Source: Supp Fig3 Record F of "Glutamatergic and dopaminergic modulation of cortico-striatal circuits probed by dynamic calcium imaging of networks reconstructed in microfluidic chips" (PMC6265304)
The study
The authors grow embryonic mouse cortical and striatal neurons in two separate chambers joined by one-way microchannels, so that cortical axons project onto striatal neurons. They image calcium to measure burst frequency and synchrony, and test glutamatergic and dopaminergic drugs.

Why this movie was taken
It belongs to a pair of records (F, G) cited for 10 µM dopamine perfused into the striatal chamber. Cortical neurons are stimulated with bicuculline, 4-AP and nimodipine. It is unsure whether F is the record before or during dopamine, and the small field is probably, but not certainly, striatal. Cells are loaded with Fluo4-AM (brighter when calcium rises), about 18-19 days in vitro. The image appears to be intensity in false colour, dark blue low to yellow-white high. Recordings were epifluorescence at 5X, one frame per 500 ms, at room temperature; the movie's own frame timing is not stated. No scale bar, clock or label is visible in the frames supplied.

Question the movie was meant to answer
What is the pattern of calcium activity across the cells in this field over time, and how are the cells' signals related to one another?

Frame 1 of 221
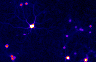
This is a sparse culture of embryonic mouse neurons, probably on the striatal side of the chip, where cortical axons arrive through one-way microchannels and release glutamate. Most striatal neurons are GABAergic projection neurons. In other preparations they rest at a very negative potential and fire only when many excitatory inputs coincide; the spikes and synaptic currents then let calcium in through voltage-gated channels and NMDA receptors. Here bicuculline (blocking GABA-A inhibition) and 4-AP (blocking potassium channels) drive the cortical cells to burst, while nimodipine blocks their L-type calcium channels. The experiment asks whether dopamine, acting through D1- and D2-type receptors, changes how often and how synchronously the target cells respond; whether it is present in this record is uncertain.

In this frame, one multipolar neuron has the strongest Fluo-4 signal, saturated in the soma and traceable into several branching dendrites, so its calcium may be raised throughout the cell. Two somata at the lower edge are also bright, while other cells are intermediate or faint. Fluo-4 brightness also depends on dye loading, cell thickness and health, so this single frame cannot separate a burst from a high baseline. Only changes over time will show which cells are active, and whether they rise together.

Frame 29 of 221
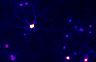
Several neurons are being driven together in repeated bursts. Fluo-4 calcium in the lower-left soma, the cluster below it, the upper pair and the far-right soma of the right-hand group falls after frame 1, probably the tail of an earlier burst. It then rises at frame 10 to a peak near frame 12, rises again at frame 21 to a peak near frame 23, and is low now. Because these cells are scattered but change together, they probably share synaptic input, either cortical glutamate release or, if this is cortex, recurrent excitation.

At frame 10, fine neurites brighten while the left-hand cell of the upper pair is still dim, which suggests a burst caught near onset: thin processes fill with calcium faster than somata. The declines would then reflect pumps clearing calcium between bursts.

Among the dimmer cells on the right, one soma above the lower bright cell follows both bursts weakly, while most others barely change, so they may be poorly connected, subthreshold or glial. The large multipolar soma stays saturated, which would hide any transients there; its persistent brightness now favours a high baseline or heavy dye loading over one prolonged burst.

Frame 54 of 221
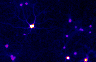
The same network burst recurs once, then the network goes quiet for longer than before. At frame 34, calcium jumps together in the lower-left soma and cluster, the right-hand upper cell and the far-right soma. It peaks near frames 37-38 with the left-hand upper cell included, is partly cleared by frame 41, and is near baseline by frame 46. This fast rise and slower fall fit a spike volley of a few frames followed by calcium extrusion and buffering. Fine neurites also light up, including those around the saturated neuron, so that cell may take part unseen.

The dim soma above the lower bright cell responds more strongly than in the first two bursts, so its share of the common drive varies. Earlier onsets came 11 and 13 frames apart, but only a slight rise in the lower-left soma has followed by frame 54, so the rhythm is irregular.

Two other right-hand cells skip the burst and brighten gradually during the quiet period: the faint soma between the two bright lower cells from about frame 42, and the uppermost right-hand soma from about frame 47. They are probably outside the shared drive: weakly connected neurons or astrocytes with their own calcium signals.

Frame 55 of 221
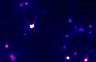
The quiet period ends here as the same scattered neurons start another burst together. Between two consecutive frames, Fluo-4 calcium jumps in the lower-left soma, at least two cells of the cluster below it, the right-hand cell of the upper pair and, more modestly, the far-right soma. A rise this abrupt in separated cells fits a synaptically driven spike volley opening voltage-gated calcium channels and NMDA receptors; a calcium wave spreading through glia would probably reach them one after another.

Fine processes brighten beside the cluster, the lower bright cell and the elongated cell in the right-hand group, while the left-hand upper cell has barely risen. As near frame 10, this looks like burst onset, with thin neurites filling first and some somata lagging or receiving weaker input. The two slowly brightening right-hand cells make no jump, which keeps them apart from the shared drive.

This onset comes about 21 frames after the one at frame 34, nearly twice the earlier 11 and 13, so the shared drive is recurrent but not strictly periodic.

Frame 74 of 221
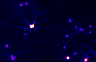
The burst begun at frame 55 ran its full course, and the driven cells are now silent again. Fluo-4 calcium peaks near frames 58-59 in the upper pair, the lower-left soma and cluster, and the far-right soma. Most of it is cleared by frame 65, with a slower tail to frame 74. Calcium in fine processes and in the diffuse surround stays high for about five frames and drops at frame 60, so firing probably ends there and pumps, exchangers and the dye's own buffering set the decay. Neurites fade ahead of somata, as expected from their high surface-to-volume ratio.

The left-hand upper cell stays low until frame 56, then overtakes its neighbour in one leap by frame 58, with about twice its rise in earlier bursts. Its dimness at onset was therefore a lag before strong firing, not weak input. It also stays brighter through frame 74, probably through a larger load or slower clearance.

The two slow right-hand cells follow a separate course. The uppermost soma peaks near frame 57 and fades gradually, and the faint one between the bright lower cells peaks near frame 64, while the burst is clearing. No second burst is visible in the 19 frames since onset.

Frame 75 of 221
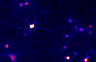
The next network burst starts here, and it recruits cells in nearly the same pattern as at frame 55. Between two consecutive frames, Fluo-4 calcium jumps in the lower-left soma, two cells of the cluster below it and the right-hand upper cell, and rises modestly in the far-right soma. Thin processes brighten beside the cluster, the elongated right-hand cell and the lower bright cell, while several other right-hand somata stay nearly flat.

The left-hand upper cell again barely rises at onset. Repetition suggests that its lag is a stable feature, probably a later-arriving or initially weaker input, rather than chance. Slow somatic build-up is less likely, because in the last burst its calcium leapt up within a frame or two once it started.

A small spot on a process below the saturated neuron also brightens, perhaps local calcium entry in a dendrite or a contacting axon, so that neuron's own participation remains uncertain.

This onset comes 20 frames after the last, following intervals of about 11, 13 and 21. Bursting may have shifted to a slower pace, perhaps through longer synaptic or membrane recovery, but so few intervals cannot establish a trend or implicate dopamine.

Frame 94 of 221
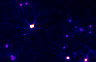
The burst that began at frame 75 has run its course, and the network is quiet again after nearly the same sequence as the previous burst. Fluo-4 calcium is highest at frames 78-80 in the lower-left soma, all three cluster cells, the upper pair and the far-right soma. The dim soma above the lower bright cell joins too, with a stronger response than before. The left-hand upper cell stays low through frame 76, doubles in one frame between 77 and 78, and exceeds its neighbour, strengthening the case for a consistent lag before strong firing.

Neurites dim by frame 81 while somata stay high; most somatic calcium is cleared by frame 88, leaving a slow tail, as expected if spiking ended near frame 80 and extrusion then dominates.

The saturated neuron's proximal dendrites and the short process leading down from it brighten and fade modestly with this burst. It probably receives the shared input, although crossing axons could contribute. Most other right-hand somata remain nearly flat, and the two slow cells finish fading. No new burst is visible 19 frames after onset.

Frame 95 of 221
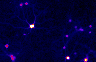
The network fires again, 20 frames after the burst at frame 75, with almost the same cells leading. Fluo-4 calcium jumps within one frame in the lower-left soma and two cells of the cluster below it, and rises less in the right-hand upper cell. The left-hand upper cell has again barely changed, as at every onset so far. Such a repeatable order probably reflects fixed wiring or cell properties. Its steep later jumps make delayed firing likelier than slow somatic calcium build-up.

Neurites beside the cluster and the elongated right-hand cell brighten too, as at earlier onsets. A short process leading down from the saturated soma brightens again, making dendritic calcium entry in this neuron more likely, though a crossing axon is still possible.

The last three intervals are about 21, 20 and 20 frames, so the rhythm looks more like it has settled at a slower pace than like continuous slowing. Recovery of synapses or excitability between bursts may set this pace; a dopamine effect cannot be inferred.

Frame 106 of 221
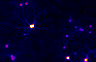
The network completes another burst and is now clearing its calcium. Fluo-4 signal in the lower-left soma, the cluster and the right-hand upper cell is near its highest at frames 97-98. The left-hand upper cell is still low at frame 96 and only partly risen at 97, then more than doubles in one frame to a peak at frame 98 above its neighbour, and remains brighter at frame 106. So steep a jump argues against slow accumulation in its soma: it probably fires two to three frames after the others, but strongly. The far-right soma and the dim one above the lower bright cell join in, while most other right-hand cells stay nearly flat.

Neurites beside the cluster fade by frame 99, just as the somata turn down. Most somatic calcium falls between frames 99 and 104, then more slowly, as expected when extrusion outlasts spiking.

The short process below the saturated soma fades after frame 98, which fits participation of that neuron. The small spot further down is about as bright now as at frame 95, so it is a poor marker of bursts.

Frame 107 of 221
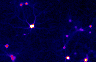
The network starts another burst only about 12 frames after the onset at frame 95, before calcium from that burst has fully cleared. In a single frame, Fluo-4 calcium jumps in the lower-left soma, the cluster below it, the right-hand upper cell and the far-right soma. The left-hand upper cell barely changes, as at every earlier onset, so the order survives a shorter recovery.

My suggestion that the rhythm had settled near 20 frames was wrong: this interval matches the 11 and 13 frames at the start. The upstream drive can re-ignite sooner, probably because burst initiation depends on chance coincidence of excitatory activity as well as recovery.

Calcium also rises in the dim soma above the lower bright cell, and along fine processes running between it and the elongated cell. This suggests these neurites carry or receive the drive, although it does not prove that the two cells are connected. The saturated neuron's proximal dendrites brighten too, supporting its participation, while neighbouring right-hand somata stay nearly flat.

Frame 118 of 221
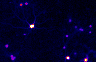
The early-triggered burst runs a full course, so only about 12 frames of recovery were enough for the network to recruit its usual members strongly. Fluo-4 calcium peaks at frames 109-110 in the lower-left soma, the cluster, the right-hand upper cell and the far-right soma. The left-hand upper cell is still low at 109, doubles within one frame to its peak at 110, and remains brighter than its neighbour at frame 118, so its delayed but abrupt response also survives the shorter interval. Its resting level before each burst has crept up since the start, which accounts for part of that lasting brightness. Some calcium left from the previous burst probably adds to these peaks, which are no higher than before.

Neurites beside the cluster and the short process below the saturated neuron brighten by frame 109 and largely fade by frame 111-112. The far-right soma and the dim one above the lower bright cell decay sooner than the upper-left cell, probably through briefer firing, weaker buffering or faster extrusion.

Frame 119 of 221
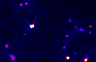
The network fires again about 12 frames after the onset at frame 107, so the short interval was not a single premature event. The pace has returned to the 11-13 frames seen early on, which suggests that the upstream circuit drifts between faster and slower bursting, perhaps as excitability or synaptic recovery fluctuates.

In one frame, Fluo-4 calcium jumps in the lower-left soma and two cluster cells, and rises less in the right-hand upper and far-right somata. The left-hand upper cell, still loaded from the last burst, does not rise, again as at every onset so far. Fine processes brighten beside the cluster, the elongated cell and below the saturated neuron, consistent with synaptically driven entry into thin neurites.

One right-hand soma between the elongated cell and the dim responder also brightens modestly, as it did at the previous bursts, so it may receive weak shared input, although calcium in the processes beside it could contribute.

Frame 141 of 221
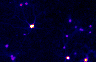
The network fires its burst and then falls silent for 22 frames after onset, just past the earlier 21-frame gap, so the return to faster pacing did not hold. Fluo-4 calcium peaks at frame 121 in the upper pair, lower-left soma, cluster and far-right soma, is already falling by frame 123, and then only creeps down. Processes stay filled for only about three frames, so this volley is shorter than most, and the third cluster cell responds weakly. The left-hand upper cell again catches up and stays brighter than its neighbour. Two closely spaced bursts may have left synapses depleted or potassium currents active, which would explain both the short volley and the pause, but chance could too.

The right-hand soma that brightened modestly at frame 119 is already dimmer by frame 123: a brief response, as weak shared input might give.

The uppermost right-hand soma instead brightens slowly from about frame 126 to 141, while the bursting cells are quiet. It repeats its slow rise of frames 47-57. This gradual, unsynchronised rise suggests a separate calcium source, perhaps store release in an astrocyte or slow activity in a weakly connected neuron.

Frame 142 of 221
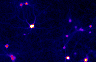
The network ends its longest pause with another burst, 23 frames after the onset at frame 119. The upstream circuit therefore stayed able to ignite, and intervals now range from about 11 to 23 frames. In one frame, Fluo-4 calcium jumps in the lower-left soma, two cluster cells, the right-hand upper cell and the far-right soma. The left-hand upper cell rises only slightly, as at every onset so far, so the order holds after long as well as short recovery.

Calcium now fills a nearly continuous thin process from the elongated cell to the dim responder above the lower bright cell, and both that soma and the one beside the process brighten modestly. Shared axonal or dendritic input along this path is likely, though a direct synapse is unproven. The second soma's repeated rise supports weak coupling to the burst.

The uppermost right-hand soma does not jump with the others, which supports a separate source for its slow rise.

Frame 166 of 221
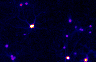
The network fires its longest volley so far and then stays silent for 24 frames after onset, just past the previous longest interval of 23. Two long pauses in a row suggest the upstream circuit has moved back to slow pacing, perhaps through lower excitability or slower synaptic recovery, though earlier paces did not last.

The left-hand upper cell leaps to its peak at frame 143, only one frame after onset, when its delay in several earlier bursts was two to three frames. It starts to fall while the lower-left soma, the far-right soma and all three cluster cells keep climbing to frames 146-148, so its firing is probably concentrated early in the burst. It is still clearly brighter than its neighbour at frame 166, partly from a raised resting level. The elongated cell's process and the short process below the saturated neuron fade by frame 150, again ahead of the somata, supporting that neuron's participation.

The uppermost right-hand soma keeps brightening through the burst, peaks at about frames 157-161 and then begins to fade. Its rise began in the previous pause and is one slow event of over thirty frames, not a response to this burst, which favours a slow neuronal or astrocytic signal outside the shared drive.

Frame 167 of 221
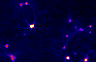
The network ends its second long pause with another burst, 25 frames after the onset at frame 142, the longest interval yet. Successive gaps of 23 and 25 frames support a return to slow pacing upstream, yet ignition remains just as abrupt. In one frame, Fluo-4 calcium jumps in the lower-left soma, two cluster cells, the right-hand upper cell, the far-right soma and the dim responder. The left-hand upper cell rises only slightly, as at every onset so far, so pacing and recruitment order seem to be set separately: probably upstream excitability for the first, local wiring or cell properties for the second.

Calcium also fills the process from the elongated cell to the dim responder, and the saturated neuron's proximal dendrites brighten, again suggesting shared input. The uppermost right-hand soma stays out and continues to fade from its slow peak.

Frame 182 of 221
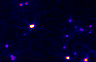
The burst that began at frame 167 runs its course, but part of the cluster drops out of it. The third cluster cell, which rose strongly with almost every earlier burst, now shows only about a fifth of its rise at frame 146, and its lower neighbour about a third; the first cluster cell still responds, less than before. Because the lower-left soma beside them responds nearly in full, the shared drive still arrives. These cells have probably lost effective input or excitability, or no longer reach spike threshold; one burst cannot say which.

The dim soma above the lower bright cell goes the other way, with its strongest response so far, near frame 171. Membership of the burst is therefore shifting from cell to cell.

The left-hand upper cell leaps to its neighbour's level or above by frame 168 and peaks at 169, again a lag of only one frame. So steep a rise favours delayed but strong firing. Processes around this pair and near the saturated neuron are fading by frame 172-173 while somata remain high, as expected if spiking has ended, and most somatic calcium is cleared by frame 179. The uppermost right-hand soma loses its slow signal without joining the burst.

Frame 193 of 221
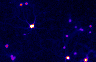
The network fires again at frame 183, 16 frames after the onset at frame 167, so the slow pacing of 23 and 25 frames did not hold; ignition upstream still looks partly random.

The order within the burst is unchanged. At frame 183 calcium jumps in the lower-left soma, the cluster and the right-hand upper cell, while the left-hand upper cell has barely risen; one frame later it is at its peak, as in the last two bursts. It then declines while the lower-left and far-right somata climb to frames 186-187. Its firing therefore starts about a frame late and is concentrated early.

The cluster stays weak. The third cell and its lower neighbour again show only a small rise, and the first reaches about half its former size, so their loss of response is not a single failure. The dim responder and the process linking it to the elongated cell join strongly, and neurites stay filled to about frame 188.

The brief brightening at frames 189-192 fills cell-free areas equally, so it is background rather than a calcium wave. The faint soma between the two bright lower cells brightens slowly across the interval, while the uppermost right-hand soma again stays out.

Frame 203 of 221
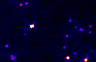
The network stays silent while its members clear the last of their burst calcium, now 20 frames after the onset at frame 183. Fluo-4 signal drifts down in the lower-left soma and the far-right soma, and more slightly in the cluster, with no abrupt step in any cell. This slow tail probably reflects extrusion of residual calcium and its release from buffers, including the dye, rather than continued spiking. The left-hand upper cell also falls but still holds more calcium than its neighbour, and its resting level is now higher than at the start of the recording.

The uppermost right-hand soma does not brighten, although it rose slowly around frames 47-57 and 126-160. Quiet alone is therefore not enough to trigger its signal, which supports an intermittent source of its own. The faint soma between the two bright lower cells, which also rose slowly around frame 50, instead passes a second slow peak and is now fading. The two slow cells overlapped the first time but not this time, so they probably do not share one trigger.

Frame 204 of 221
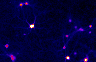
The network ends its pause with another burst, 21 frames after the previous onset and within the earlier range of 11 to 25, so the pace still wanders without a lasting trend. In one frame, Fluo-4 calcium jumps in the lower-left soma, two cluster cells, the right-hand upper cell and the far-right soma.

The left-hand upper cell now rises in the same frame, by nearly as much as its neighbour. Its delay was two to three frames around frames 55-107 and about one frame in the last three bursts, and here it is below one frame. The input that drives it has probably become stronger or earlier, or the cell more excitable, as its rising resting calcium would also allow.

Calcium fills the process from the elongated cell to the dim responder, and both somata and the one beside the process brighten. A faint process also links the elongated cell toward the far-right soma, suggesting shared input reaches further, though no synapse is shown. The saturated neuron's proximal dendrites brighten again, while the uppermost right-hand soma stays out.

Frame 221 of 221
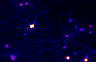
The network completes its last recorded burst and ends quiet, with no new onset in the 17 frames since frame 204. The left-hand upper cell peaks first, at frame 205, and is falling while its neighbour stays high to about frame 208 and the far-right soma climbs to its largest peak at frame 208. The first cluster cell holds at a modest level for four frames and then jumps at 209, while its two neighbours barely respond, as in the last two bursts. The elongated cell's process has largely faded by frame 211, before the somata clear, again consistent with spiking that ends before extrusion is complete.

A branching process running down from the saturated neuron fills during this burst and stays bright to frame 221, long after the other cells' neurites have faded, and that neuron's other dendrites recover brightness they had slowly lost. The bright lower-right cell also brightens slowly. The cell-free background does not rise with them, so this is probably a slow calcium rise in these cells, although a small focus change cannot be excluded.

Overall, a scattered subset bursts together at irregular intervals of about 11-25 frames, probably through shared synaptic drive, with membership shifting over time, while other cells respond weakly or separately. This record alone cannot reveal a dopamine effect.

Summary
Scattered neurons, probably striatal targets of cortical axons, repeatedly received a shared excitatory drive. Spikes and synaptic currents probably let calcium in through voltage-gated channels and NMDA receptors, and slower extrusion then cleared it. Fluo-4 shows twelve bursts, with onsets near frames 10, 21, 34, 55, 75, 95, 107, 119, 142, 167, 183 and 204. Intervals wandered between 11 and 25 frames, averaging 17.6, without a lasting trend. If each movie frame is 500 ms, which is unconfirmed, that is about 9 s per burst, slower than the roughly 0.23 Hz reported for striatal cells in similar chips under the same cocktail (PMC6072786).

The lower-left soma, upper pair and far-right soma took part each time. Calcium usually jumped within one frame, peaked 1-6 frames later and was mostly cleared about ten frames after onset, leaving a slow tail. Fine neurites filled early and faded before somata. Participation shifted: the three-cell cluster responded strongly until frame 142, then two of its cells almost dropped out from frame 167 and the third weakened, while the soma above the lower bright cell responded more strongly in several later bursts. The multipolar soma stayed saturated, but its dendrites brightened modestly with bursts, and one branching process stayed bright after the last. Recording ended in quiet at frame 221.

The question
The movie answers this partly. Calcium activity is recurrent, irregular and synchronous within a core subset, whose signals are strongly correlated: onsets at frames 55, 75, 95, 107, 142, 167, 183 and 204 show separated cells rising together, and frames 74, 118, 141 and 221 show them quiet or clearing. Synchrony is incomplete, because the left-hand upper cell starts late, some right-hand cells respond weakly, cluster cells drop out, and two right-hand cells brighten slowly on a course uncorrelated with the bursts. Shared synaptic drive is the likeliest explanation, but common input cannot be told from local connections. Saturation and a background flash at frames 189-192 limit some readings.

The paired Record G shows the same cells. There bursts come about every 23 frames, the far-right soma responds strongly in only three of eight, the upper pair misses some, and the cluster stays weak. Cluster loss at the end of this record continues there, so this record probably came first. Dopamine could explain the sparser recruitment, but so could time or rundown, and the records do not state their condition.

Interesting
1. The left-hand upper soma starts after its neighbours, then leaps to its peak within a frame or two. Its delay was two to three frames at 55-107, about one at 142, 167 and 183, and less than one at 204, while its resting signal crept up. Delayed firing that became easier to trigger would explain this. The lag and its shortening are well supported, the cause is not. Faster imaging with paired patch recording would test it.

2. Two cluster cells lose most of their burst response between frames 142 and 167, while the lower-left soma nearby keeps responding. Lost excitability, synaptic depression or a drug reaching them could be responsible. The change is clear, its cause unknown. Glutamate puffs onto these cells, or washing out the drug, would separate failed input from failed excitability.

3. The uppermost right-hand soma brightens slowly twice (frames 47-57 and 126-160), and the faint soma between the bright lower cells also twice (near 64 and 195), without following bursts. They may be astrocytes or weakly connected neurons. The slow rises are clear, cell identity is unknown. GFAP and MAP2 staining after imaging, plus blocking glutamate receptors or store release, would separate these.

